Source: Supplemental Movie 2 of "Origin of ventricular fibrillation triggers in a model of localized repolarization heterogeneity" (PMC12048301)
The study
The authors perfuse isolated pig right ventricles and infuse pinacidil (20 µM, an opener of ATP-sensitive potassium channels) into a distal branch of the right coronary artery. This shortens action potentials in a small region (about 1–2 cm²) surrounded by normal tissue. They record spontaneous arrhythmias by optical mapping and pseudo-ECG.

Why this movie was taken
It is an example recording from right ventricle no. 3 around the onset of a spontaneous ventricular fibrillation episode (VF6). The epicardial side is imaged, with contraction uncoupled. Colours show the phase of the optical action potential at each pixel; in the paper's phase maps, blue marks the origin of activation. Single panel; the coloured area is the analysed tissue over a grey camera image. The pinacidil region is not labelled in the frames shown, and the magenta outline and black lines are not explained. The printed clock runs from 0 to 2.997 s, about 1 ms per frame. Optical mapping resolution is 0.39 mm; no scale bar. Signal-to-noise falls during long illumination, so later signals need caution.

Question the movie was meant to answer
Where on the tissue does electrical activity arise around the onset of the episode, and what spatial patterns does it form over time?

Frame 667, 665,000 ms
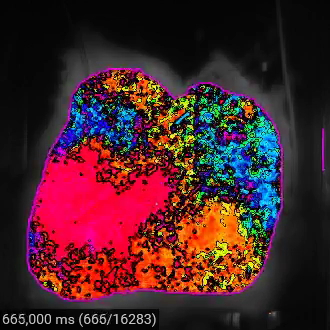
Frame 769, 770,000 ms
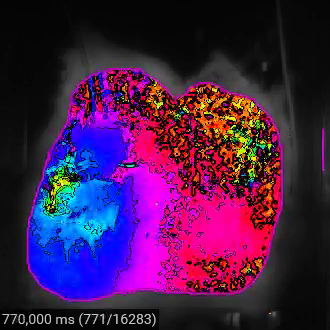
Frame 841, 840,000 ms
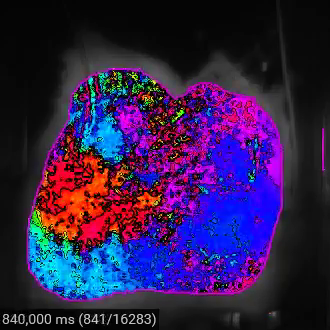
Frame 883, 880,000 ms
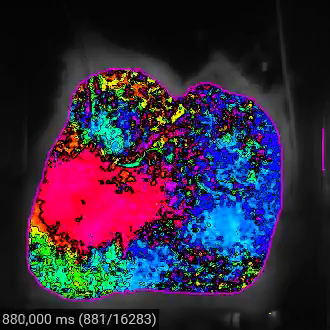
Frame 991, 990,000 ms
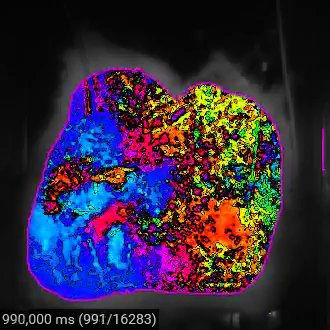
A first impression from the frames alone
The spot that recovers earliest in the first beat later becomes the recurring entry site for re-entry. Seen: in the first beat (about 0.5 s) the lower left end of the oblique band repolarizes ahead of all other readable muscle. At about the same place, a small pocket is already back near resting phase at 0.99 s among depolarized cells, and the fourth activation enters there by 1.026 s. A pocket lies there again at 1.196 s, shortly before the next climb of the interior at about 1.22 s. Less advanced pockets enclosed by activated cells sit there at about 1.37 and 2.40 s. Known: early recovery beside depolarized muscle can let current re-excite cells or let a wave turn. Inference: fine recovery structure inside the treated region, not only its outer border, may choose and hold the re-entry site; local perfusion, fibre direction or wall thickness could set it. The background describes the region only as a whole.

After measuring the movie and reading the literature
Early-recovering spot is only briefly a re-entry gate
In one fibrillation episode in a pig right ventricle, four waves in a row entered near one early-recovering tip of the drug-treated patch within about 0.3 s, but the triggering beat started elsewhere, the spot was not favoured over the whole recording, and a second episode in the same ventricle started at other sites.

The authors shorten action potentials in one patch of pig right ventricle and film fibrillation starting. The first reader proposed that the spot recovering earliest in the last regular beat becomes a recurring entry site for re-entry.

The clustering test this idea needs came out against it. Over 0.9-3 s only 2 of 175 new activations fall at the spot, and singularities are as common there as at random border sites. The detector misses sites reached by travelling fronts, so this excludes a dominant source, not a brief role.

The recovery half is nearly right. The oblique band recovers about 50 ms before the neighbouring left lobe and 100 ms before muscle below, but its lower-left tip is tied with, or 10-15 ms behind, its middle. Static blemishes lie beside the tip.

The recurrence is real but short. The trigger starts in the other short-recovery lobe, about 14 mm away, and the next beat lights a wide area. Then four consecutive activations, of six from the trigger to 1.31 s, appear within 5 mm near the tip at 1.03, 1.12, 1.22 and 1.30 s. A recovered pocket is visible there before two of them. Later behaviour is mixed: mostly elsewhere at 1.37 s, a large patch there at 1.44 s, and the 2.40 s pocket about 10 mm away.

Between entries the front runs counter-clockwise round the left lobe, one turn per 85-95 ms for three turns. The tip then looks like the return point of a circulating wave. This was seen on a ring centred after viewing the data; no fixed singularity was found, and 25 ms gaps before two returns leave room for re-excitation or a deep route. Early recovery keeping the tip excitable is inference.

In the other episode of the same ventricle the band again recovers early, yet the trigger starts at (89,200) and the first cycle near (46,231); in the second cycle the tip is re-activated about 20 ms after the left lobe. Early recovery alone does not choose the entry site.

The source paper already reports border-zone breakthroughs becoming rotors by the second cycle, marks rotors near this corner (Figure 8B), and plots both short lobes with stars at the tip (Figures 5, 7). It does not compare the lobes. Its VF6 star lies at the tip, whereas the movie and Figures 4C and 8B put the trigger where VF3 is starred; this rests on matching by eye. Figures 1-3 and S1-S2 were not opened.

Overall: a short-lived recurrence in one of two episodes, mostly reported, cause untested.

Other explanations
1. Repeated phase-2-type re-excitation at the tip by current from depolarized neighbours (about 20%). For: pocket beside depolarized muscle before 2 of 4 entries; 25 ms gaps. Against: orderly rotation between entries; the trigger is elsewhere.
2. Breakthrough from endocardium, Purkinje tissue or an intramural path near the spot (about 15%). For: near-synchronous activation at 936; gaps before entry. Not testable from the epicardial view.
3. The earliest-recovering spot selects and HOLDS the entry site (first reader's strong form; about 10%). For: four consecutive entries and another activation at 1436. Against: no excess over random border sites; trigger elsewhere; VF2 has the same early band but a different trigger and first-cycle site.
4. Artefact of blemish, phase processing or noise (about 5%; likelier for later pockets). For: static blemishes beside the tip. Against: entries cover hundreds of pixels and propagate.

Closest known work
PMC12048301 (opened; source, nearest): same recording; border-zone triggers, repeated breakthroughs, rotors in the same zone, APD map with two short lobes. Left as new: the lobe-level separation of trigger and return site, and the path round one lobe, in one episode.
PMC10150924 (opened at passages; Circle of Reentry): a sufficiently large early-repolarizing region beside late tissue plus a premature beat from the early region supports re-entry; the human PVC activation follows the prior beat's recovery pattern. Differs: patient electrocardiographic imaging and simulation, not repeated entry points within a treated patch.
PMC9674780 (not opened, abstract listing): regional dofetilide and pinacidil gradients in pig hearts; T-wave markers.
PMC7105818 (not opened, abstract listing): re-entry vulnerability index from activation and repolarization times; other disease and method.

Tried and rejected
Repeated or spliced frames: none; minimum consecutive difference 10.6.
Clustering of new-activation sites and phase singularities at the spot over 0.9-3 s: no excess.
Fixed rotor core at the left lobe by ring charge: not above other centres; the highest were near (188,228), next to the noisy midline.
Singularity tracks of 40 ms or more at the spot in 1.03-1.3 s: none; the nearest in that window is at (53,234), 1031-1071.
Tip as trigger origin: rejected in this movie; the sliver there is a static blemish.
2.40 s pocket as the same site: rejected, about 10 mm away. The 1.37 s event: mostly elsewhere, with only small patches at the spot.
Not run: ring analysis on VF2; a shuffled-centre test of the slanted stripes; tests on raw voltage (not supplied).

